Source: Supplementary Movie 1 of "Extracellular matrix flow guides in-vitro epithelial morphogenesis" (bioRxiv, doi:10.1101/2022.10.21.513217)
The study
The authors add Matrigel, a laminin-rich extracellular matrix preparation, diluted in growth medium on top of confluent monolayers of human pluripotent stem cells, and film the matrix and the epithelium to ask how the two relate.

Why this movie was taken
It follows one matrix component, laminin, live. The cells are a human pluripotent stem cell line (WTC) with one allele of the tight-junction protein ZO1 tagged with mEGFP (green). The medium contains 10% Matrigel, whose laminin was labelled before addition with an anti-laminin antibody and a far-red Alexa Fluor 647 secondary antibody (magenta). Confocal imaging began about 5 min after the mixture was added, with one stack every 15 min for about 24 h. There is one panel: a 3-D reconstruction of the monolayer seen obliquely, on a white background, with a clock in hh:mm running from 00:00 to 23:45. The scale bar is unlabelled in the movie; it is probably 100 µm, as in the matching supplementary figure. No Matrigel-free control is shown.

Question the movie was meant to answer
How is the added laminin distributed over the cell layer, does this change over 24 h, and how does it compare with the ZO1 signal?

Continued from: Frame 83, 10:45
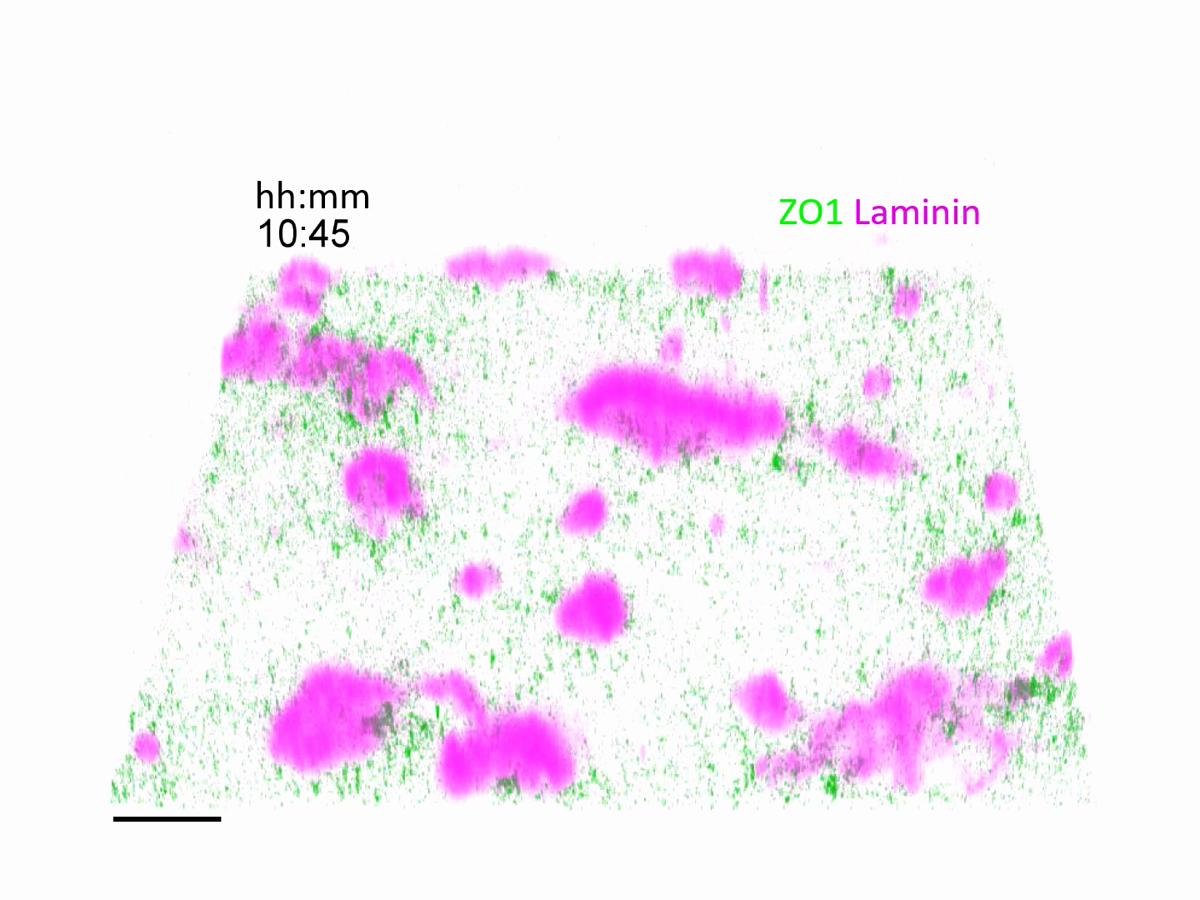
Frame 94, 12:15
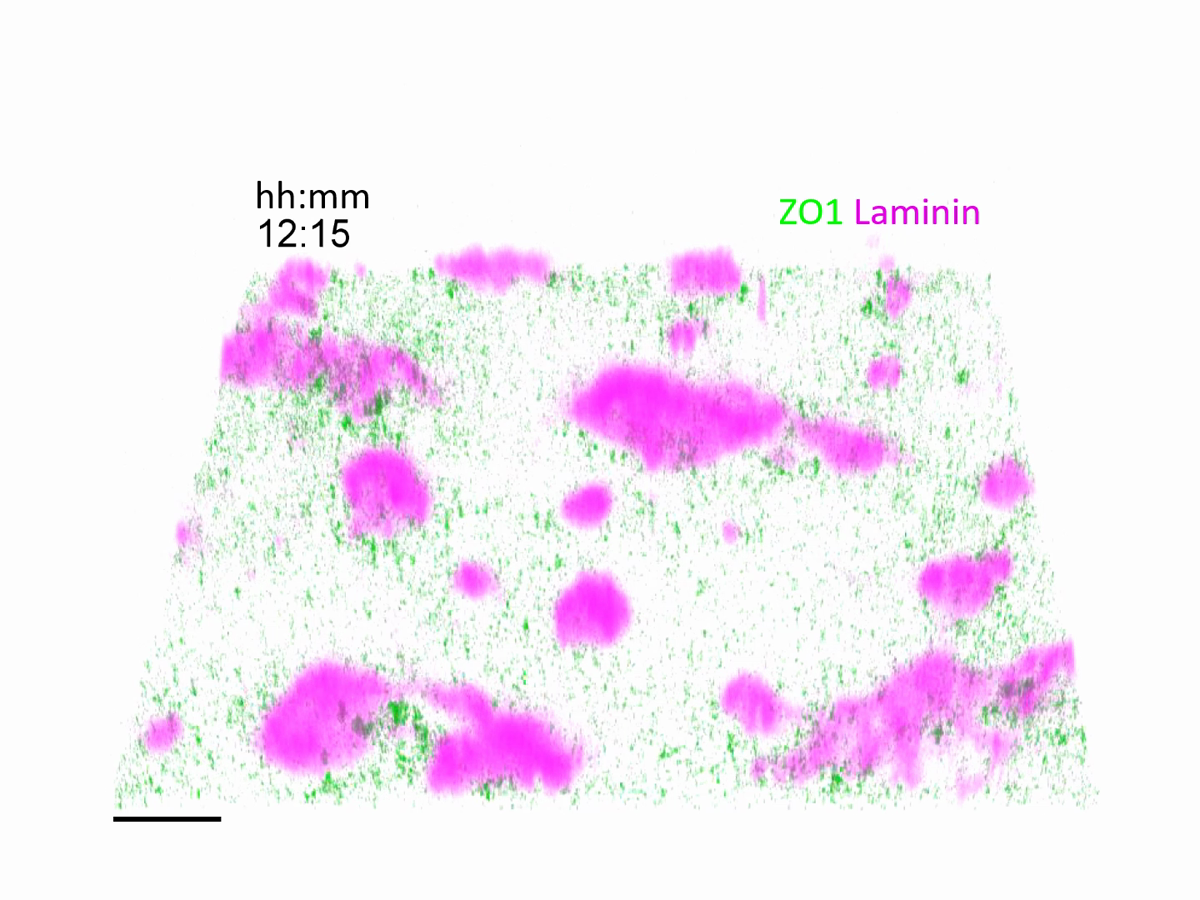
Laminin deposits are now linking into longer assemblies, and two of these links form across the ZO1-rich sites noted earlier, so ZO1 enrichment was in place before the matrix crossed. The right-edge focus lengthens and joins the branched near-right mass across its ZO1 patch, which then dims, probably because laminin covers it. The strand from the two-lobed mass extends toward the large left deposit until a faint laminin bridge spans the gap, with the dense ZO1 patch just beneath it. The spindle-shaped deposit moves up against the central mass and their link thickens, while the small ZO1 cluster there fades or becomes covered.

This repeated arrangement strengthens the idea that cells between deposits crowd or constrict as matrix is drawn together, but folding or tilting could also concentrate ZO1. The left-hand gap does not close, so bridging need not bring the main masses together; added laminin or stretching may suffice.

The ragged lower margins at 10:45 were transient: the central mass fills in below and the round left deposit broadens and loses its tail, consistent with renewed compaction plus growth. Isolated central foci hardly change and still lack ZO1 halos.

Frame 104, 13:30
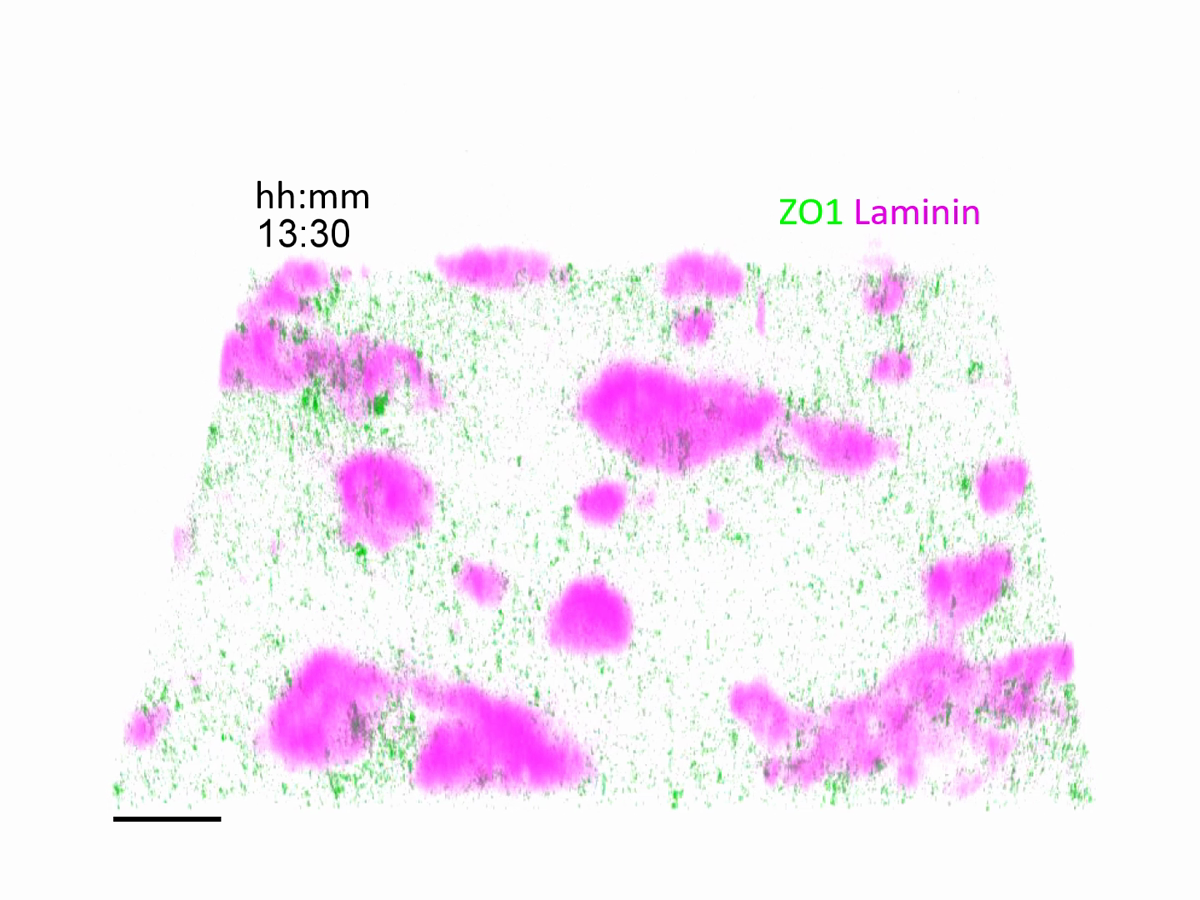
Laminin consolidation continues, but more slowly and mostly by local linking. The near-right focus stretches toward the branched mass until they touch by 13:30, and the deposit behind that mass sends a faint extension down to it. Such directed elongation fits traction through shared matrix, by cells or by the network itself, although laminin added along the gap would look similar. The strand of the two-lobed mass thickens and merges into its body, forming a broad wedge. The wedge's inner edge advances, and the gap to the large left deposit narrows by about a fifth under its thin bridge. The wedge also extends at its outer end for most of the interval, so this looks more like spreading or growth than travel.

ZO1 dims over the whole sheet toward 13:30, even on bare epithelium, so imaging probably contributes. Relative to that background, ZO1 in the gap stays about three times denser, although laminin now overlies part of it, and the compact patch under the far-left deposit stands out more. A small cluster also shows at the lower tip of the round left deposit from about 13:00. Local junction crowding or constriction at laminin margins remains possible, but a tilted tissue surface could also produce this. The isolated central foci remain without halos.

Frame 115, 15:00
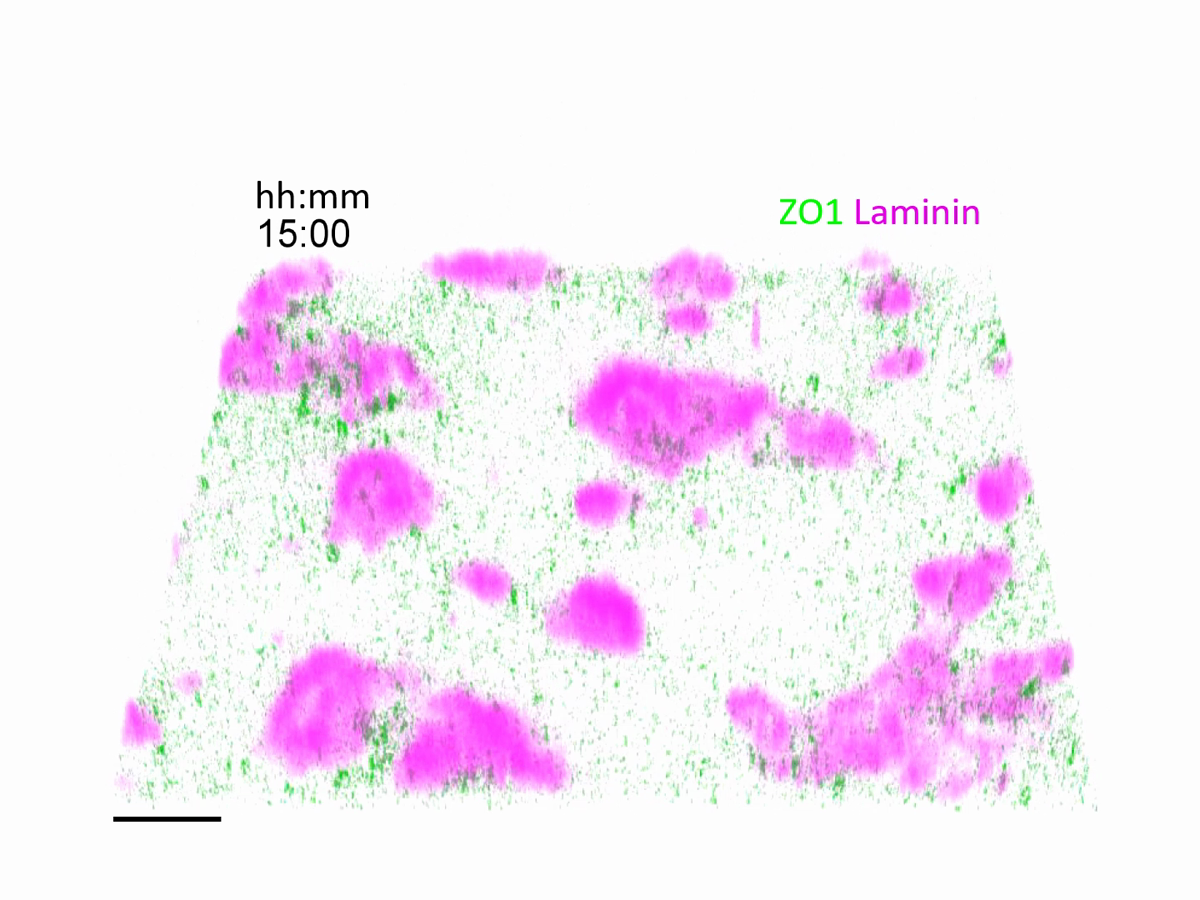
Laminin now stops gaining ground: deposits cover a little over a fifth of the sheet by about 13:45 and cover no more by 15:00, while their densest parts fade slightly. Supply from the medium may be running out, or loss, spreading and bleaching may balance it. The existing matrix is still rearranged, and its connections probably carry load. The wedge near the front edge shifts bodily toward the large left deposit by roughly a fifth of a scale bar, while that deposit stays put and the dome-shaped central deposit leans the other way, which argues against whole-field drift. Its upper arm shortens and the bridge fades as the gap narrows. Likewise, the spindle loses its outer tip and moves against the central mass. Cell traction through integrins or contraction of the laminin network could do either.

ZO1 dips over the entire sheet at 14:00 and recovers by 14:45, so brightening under the far-left deposit need not be local. What remains local is its excess there and in the narrowing gap, where crowded or constricted junctions are plausible, as is folding. The near-right mass stays perforated and ZO1-flecked, and the deposit behind it is now joined to it by a thin laminin neck.

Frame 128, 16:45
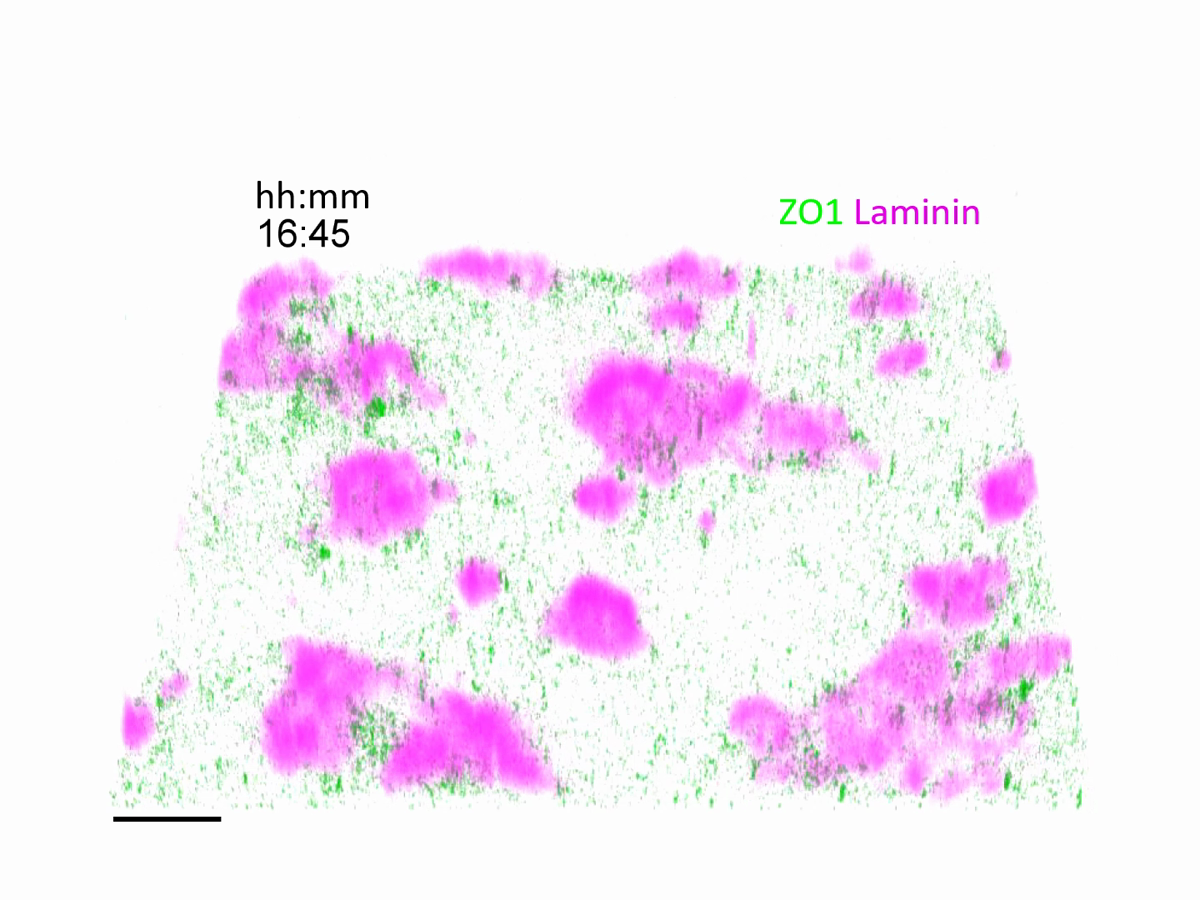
ZO1 stays concentrated in small foci at laminin margins while the matrix changes slowly. The clearest lies under the far-left deposit; it sharpens from about 16:00 at a site already enriched before 15:00, so junctions there may be held crowded or constricted. ZO1 also dims over the whole sheet around 15:45 and recovers by 16:45, so the general brightening at the end, including much of that within the near-right mass, is not local. Apical constriction is plausible. In other work, pluripotent stem cells sandwiched in dilute Matrigel form cavities within 48 h, with ZO1 at the apical junctions [PMC4620584], but no cavity is resolved here, and folding remains possible.

The round left deposit retracts its lower tail and becomes blocky, and a compact ZO1 spot shows beyond its edge only at 16:45. The small focus nearby rounds up, consistent with compaction.

The spindle still moves against the central mass but becomes fainter and more ZO1-flecked, while that mass broadens below. The large left deposit becomes notched, and the ZO1-filled gap to the wedge barely narrows further. The laminin neck behind the near-right mass breaks by about 15:45, so links can be lost as well as made. Local pulling and relaxation probably oppose each other; cell traction and network contraction remain indistinguishable.

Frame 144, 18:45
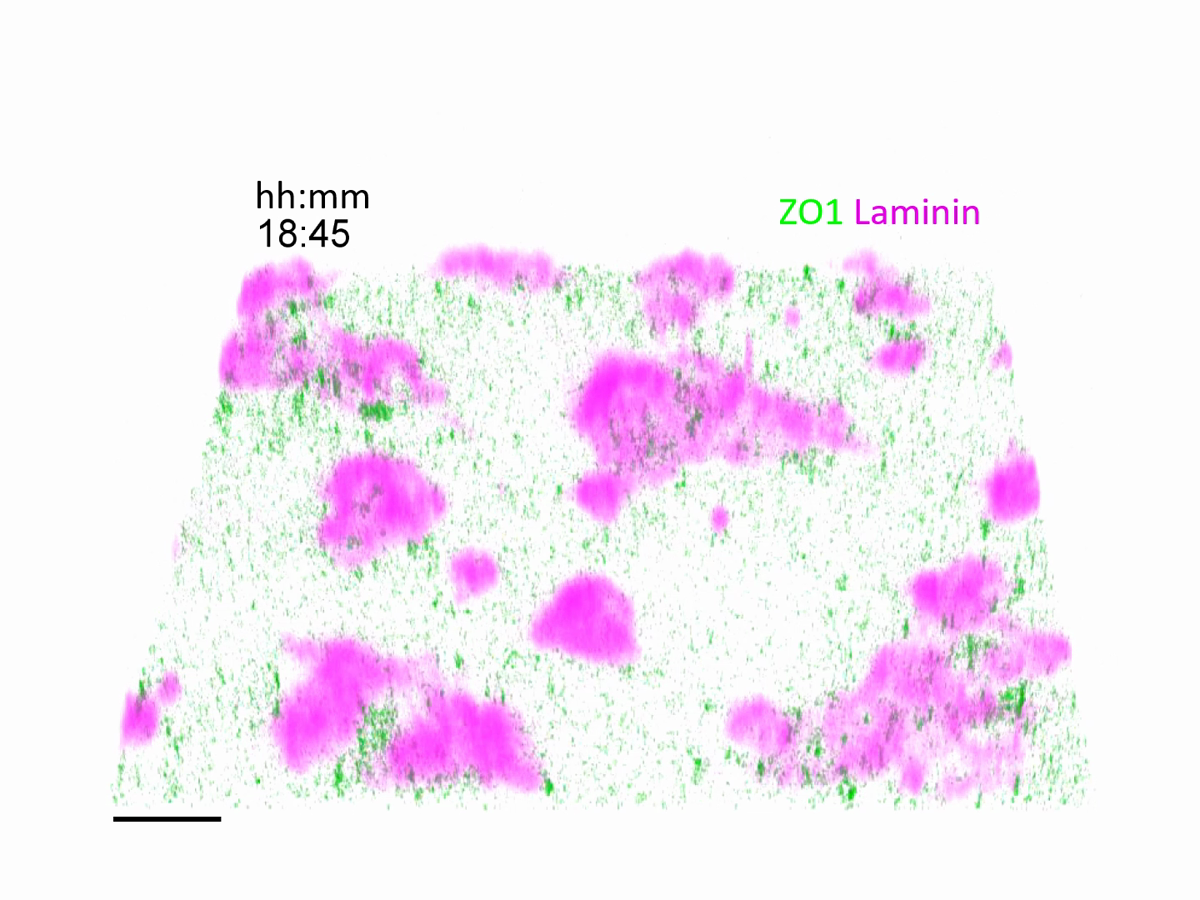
Laminin keeps consolidating by slow fusion without covering more of the sheet. The spindle and central mass become one tapered deposit, and laminin fills the space above the small focus just below, joining it from about 17:15. A far central pair also merges. The combined mass does not round up; its spindle side thins and gains ZO1 flecks, as if the matrix were stretched or spread over cells, although a tilted surface could expose more junctions.

The ZO1 focus under the far-left deposit strengthens until about 17:45, even while ZO1 dims across the rest of the sheet, then broadens into a flatter patch at the same site. It therefore persists for hours, which fits sustained junction crowding or constriction; a fold would do the same, and no lumen is resolved. The spot below the round left deposit is gone by 17:00 and was brief. ZO1 also accumulates in an opening within the near-right mass from about 17:45, so the matrix there stays open rather than compacting.

The large left deposit moves toward the wedge by about a seventh of a scale bar, while the wedge's body hardly moves, and ZO1 persists between them. Pulling by cells or the network could do this.

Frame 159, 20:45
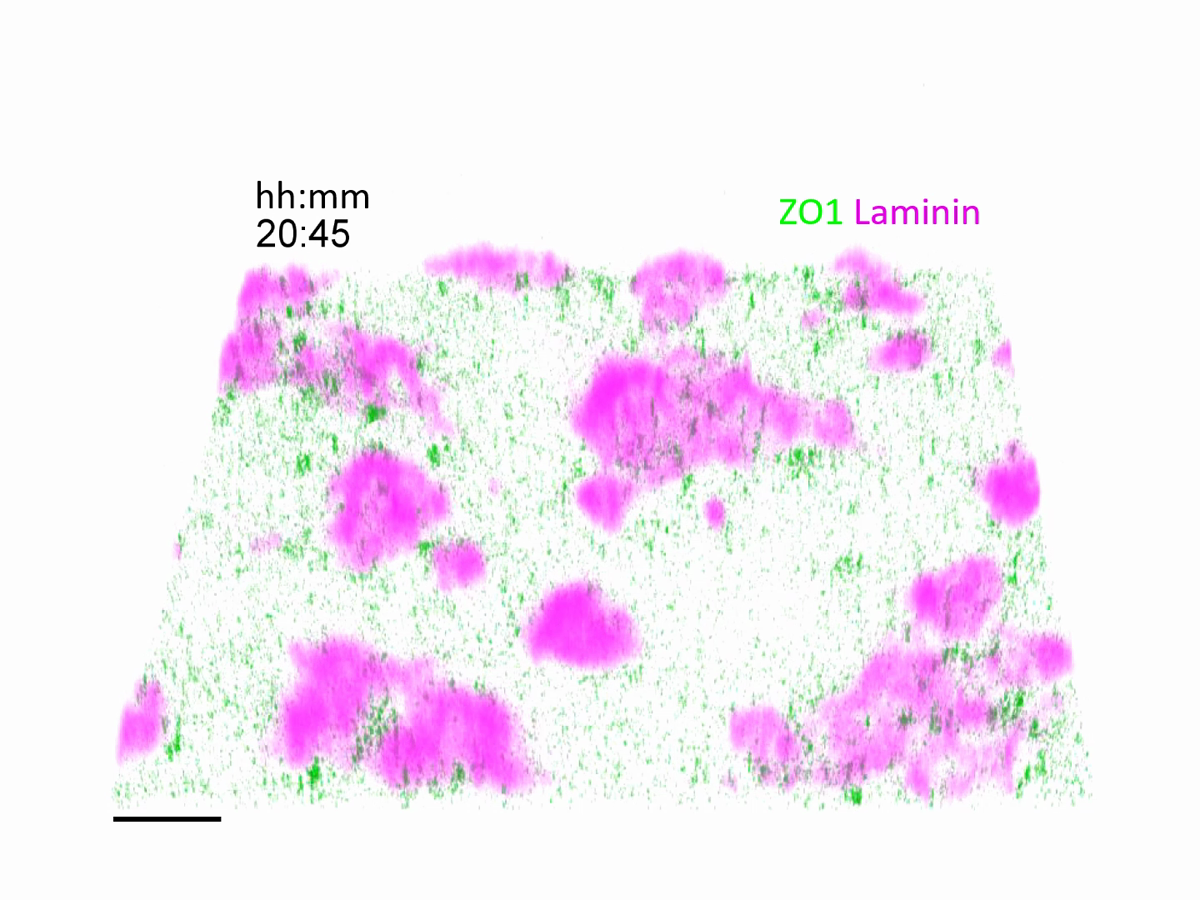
Laminin consolidation is now slow and local, with small deposits drawn toward neighbours while the larger masses mostly hold their positions. The small focus below the round left deposit moves up against its lower margin, and ZO1 streaks gather in the narrowing gap from about 19:45, when ZO1 is dim elsewhere, so this enrichment is local. Two left-edge foci fuse. The central mass loses its thin upper spike, and its tapered end shortens into a bead, as expected when stretched matrix recoils or is hauled in. This weakens the 18:45 idea of continued spreading there.

The far-left laminin instead extends an arm toward the round deposit from about 19:45, and by 20:45 a compact ZO1 spot appears between the arm and that deposit. Cell crowding or constriction between converging deposits fits again, though folding would too. Other ZO1 clusters on this ground brighten together with the whole sheet, which has been rising and falling about every two hours; focus or culture conditions are the likeliest cause. ZO1 also persists between the large left deposit and the wedge, and in the near-right opening, where laminin remains perforated.

A faint laminin patch appears late on bare epithelium at the left, so some capture from the medium may continue.

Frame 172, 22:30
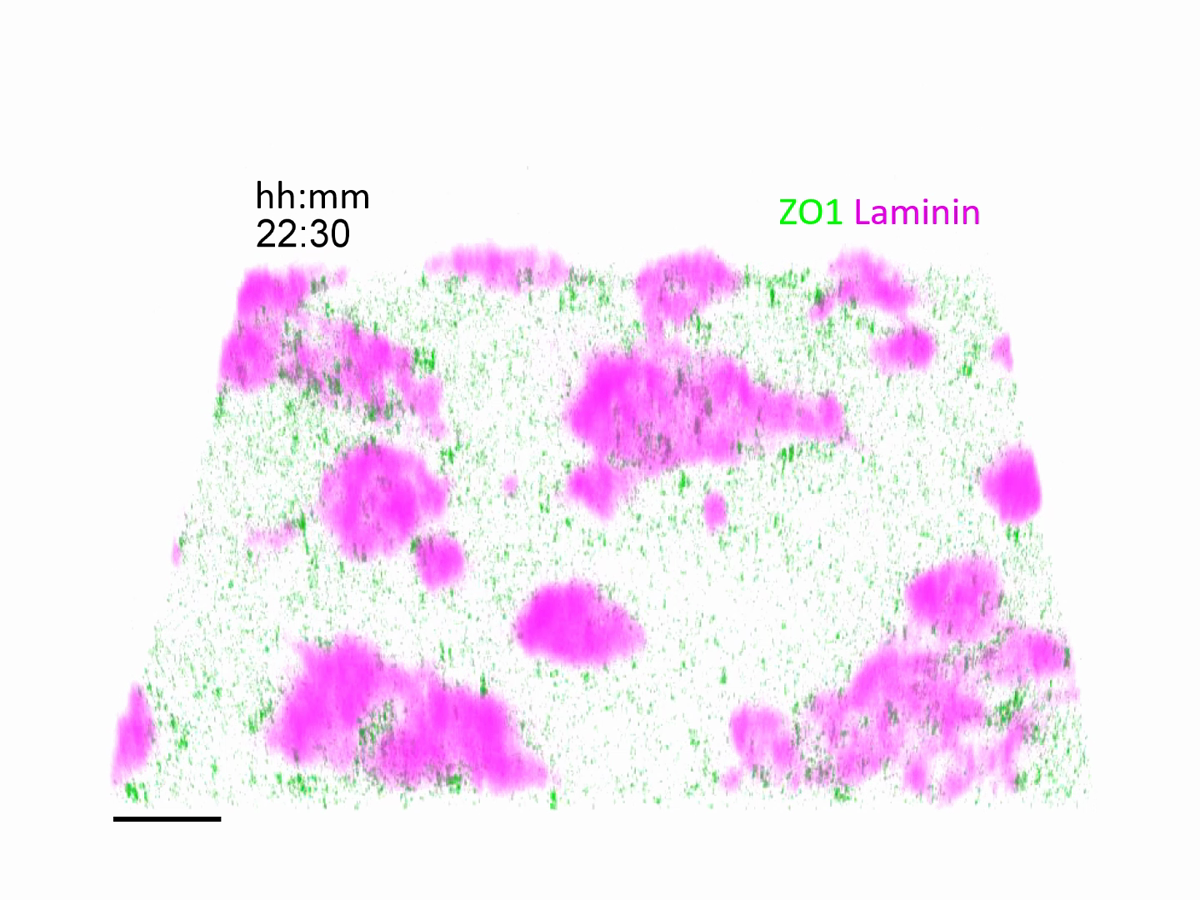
Laminin deposits are settling into smoother shapes, while small ones are still drawn into large neighbours. The small focus below the round left deposit moves against its lower margin and now touches it, and the ZO1 streaks between them thin out. The focus beneath the central mass broadens its attachment, that mass's beaded end shortens and blends in, and a far-edge deposit reaches down to join its upper side from about 21:45. The dome becomes an oval. Network cohesion explains the smoothing, but the directed approach also fits cell traction.

The arm that the far-left laminin had extended by 20:45 thickens and keeps its length, and the compact ZO1 spot between it and the round deposit persists. The convergence there is therefore maintained rather than reversed. Fainter ZO1 clusters nearby dim with the whole sheet around 21:30, so their loss is not local. ZO1 persists in the gap between the large left deposit and the wedge, though laminin encloses more of it, while the near-right mass remains perforated.

At 22:30 nearly all large deposits brighten together, by roughly a tenth, within one interval. Such a uniform step points to imaging rather than sudden deposition. The late left patch grew before this step, up to about 21:30, which supports slight continued capture. Much of the epithelium still carries no detectable laminin.

